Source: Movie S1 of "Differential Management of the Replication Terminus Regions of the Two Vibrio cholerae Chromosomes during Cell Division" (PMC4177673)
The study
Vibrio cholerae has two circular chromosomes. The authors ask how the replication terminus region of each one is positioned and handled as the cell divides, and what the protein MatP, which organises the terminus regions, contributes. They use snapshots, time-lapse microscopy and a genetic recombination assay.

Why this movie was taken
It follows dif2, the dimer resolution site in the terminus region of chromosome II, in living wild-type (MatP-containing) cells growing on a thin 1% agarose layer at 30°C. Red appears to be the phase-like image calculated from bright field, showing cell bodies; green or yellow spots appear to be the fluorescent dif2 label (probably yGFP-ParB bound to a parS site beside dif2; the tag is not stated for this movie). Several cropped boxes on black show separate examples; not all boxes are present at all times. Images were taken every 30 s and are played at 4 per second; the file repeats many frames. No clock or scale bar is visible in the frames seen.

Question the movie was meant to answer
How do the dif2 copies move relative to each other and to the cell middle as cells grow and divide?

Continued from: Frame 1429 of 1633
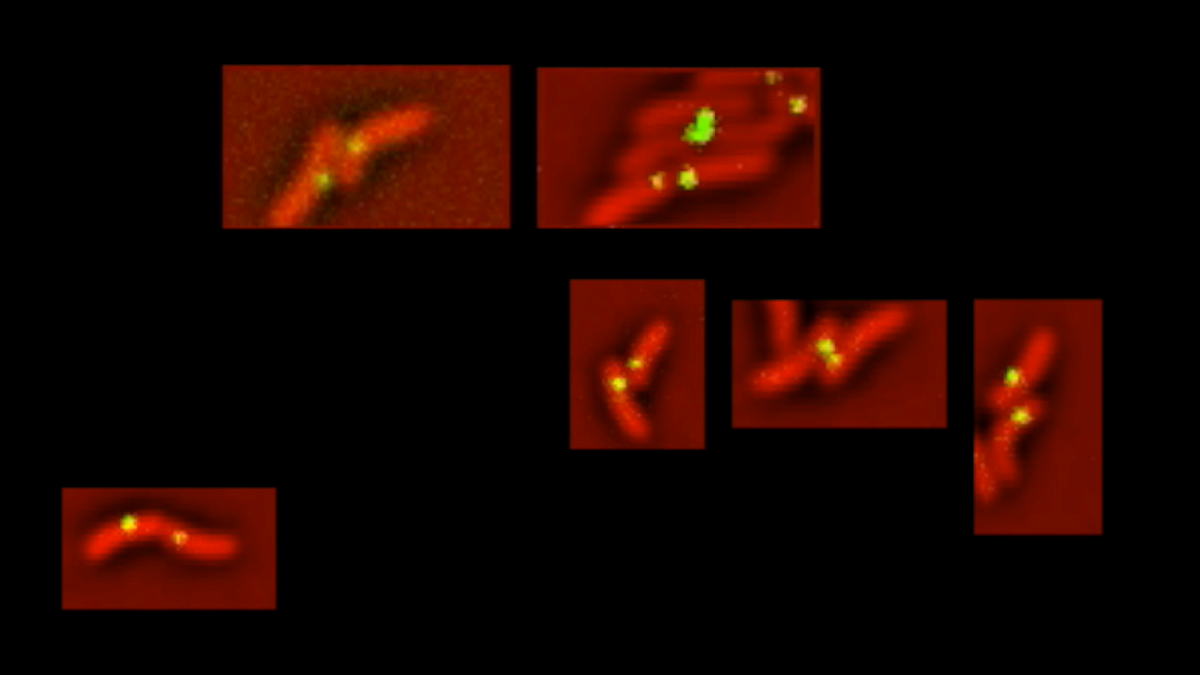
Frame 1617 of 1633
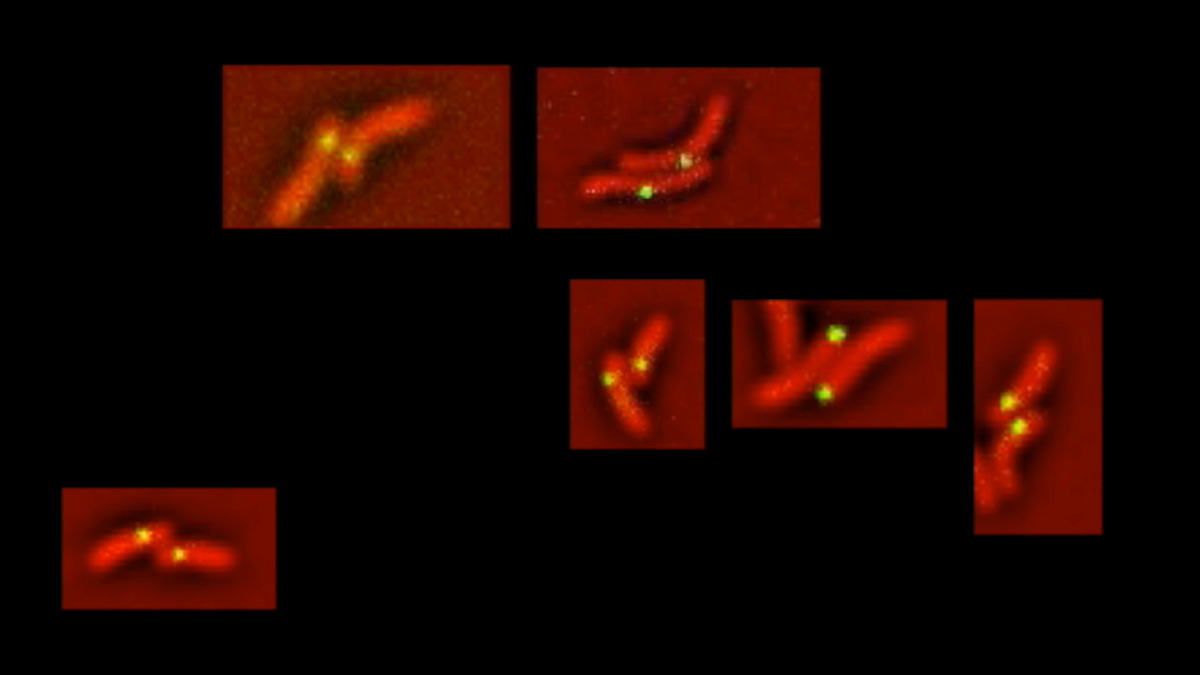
The widely separated cell now divides, and its dif2 copies return toward the division site as it does. While the outline is smooth they first spread by about half again, one of them coming close to the old pole; then a sharp step appears between them and the daughters' new ends slip past each other, with each copy drawn in near a new end. Wide separation therefore does not commit dif2 to the old poles. Septal or MatP-dependent recapture could bring it back, as could nucleoid recoil.

In the divided pair beside a neighbouring cell, both copies step inward, then return and settle at the tips of the new ends while the daughters slide further alongside each other. The copies in the daughters of the longest-looking cell also end closer to their new ends, at about half their earlier spacing. So the loose zone I described can include the pole tip.

In the crowded group, the lowest pair opens steadily along the axis, and the merged cluster above resolves into separate foci. Another example then replaces this group, so its outcome is unseen.

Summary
Replication of *V. cholerae* chromosome II ends near dif2, so its sisters are among the last parts to separate before division. Each image lasts 7–8 file frames and images were taken every 30 s, so 100 file frames are about 6.7 minutes and the cells are followed for up to about 100 minutes.

At frame 125 most labelled cells carry one focus or a touching pair, at mid-cell or off-centre. Between frames 125 and 221, off-centre foci move to mid-cell, and sister pairs open and reunite there. Divisions begin around frame 430 and continue to 1617: the cell pinches between the copies, then the new ends slip past each other. Ten of the eleven cells shown outside the crowded group divide. Most daughters first hold dif2 near the new pole, and some copies later move inward and return.

The driving force is not visible. A flexible tether, confinement or retention by MatP and the septum would all fit.

Two cautions apply. The isolated cell of frame 121 resolves its sisters only around frames 586–660 and is still undivided when last seen near 1405; the early-spaced, longest-looking cell is a different one. Around frames 1366–1387, and again from 1405, two examples lose fluorescence and then focus. These are imaging lapses, not events in the cells.

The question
Before division, dif2 sisters stay mainly around mid-cell, where they repeatedly separate and meet again (frames 193–373). Even wide gaps can close. Sisters often become distinct well before any constriction is visible, in line with earlier work in which the terminus sisters of chromosome II separate before those of chromosome I (PMC4091711). In most cells the copies occupy opposite sides of the division site as the septum forms, and each daughter inherits one near its new pole (469, 1389, 1617). The former long cell (1021) and the cell that constricts against a neighbour (1069) are exceptions, with copies inset. Later inward movement is often reversed (1209, 1373).

The movie answers the descriptive question clearly in outline but only partly overall: examples are selected, replication is unmarked and foci can hide in depth. It cannot by itself show MatP's contribution. The companion Movie S2 shows two cells lacking MatP: in both, once the sisters part they go to opposite halves and are not seen to reunite before division, and in one a copy reaches the old pole and stays near it for almost half an hour. That contrast suggests MatP favours return to mid-cell, but two cells cannot establish it.

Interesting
1. One MatP-containing cell's dif2 copy reaches the old pole while its sister stays at mid-cell (469). They are together from about 805 to 1024, then part and the cell divides within about two minutes, with dif2 near both new ends (1045). An elastic DNA link or recapture could explain this. I am fairly sure of the return, not its cause. Track a second locus nearby, and compare *matP* and topoisomerase IV mutants over many cells.

2. Sisters draw into one signal at a visible notch (664–670), then part crosswise (715). Either the septum still admits DNA, possibly allowing late dimer resolution, or the cell has already been cut and the copies lie at two overlapping new ends. The sideways step in the outline favours the second, so confidence in a true meeting is low. Test with FtsK and membrane labels in three dimensions, plus *ftsK* or *xerC* mutants.

3. Daughters slip past each other abruptly (970, 1045, 1585), suggesting that strain is released when the last wall breaks. In *E. coli* time-lapse, sliding of the daughters marks completed scission (PMC5391129). The slip is clear, but the strain mechanism is a guess, and agarose confinement may contribute. Test with faster imaging, softer gels, straight mutants and wall-hydrolase mutants.

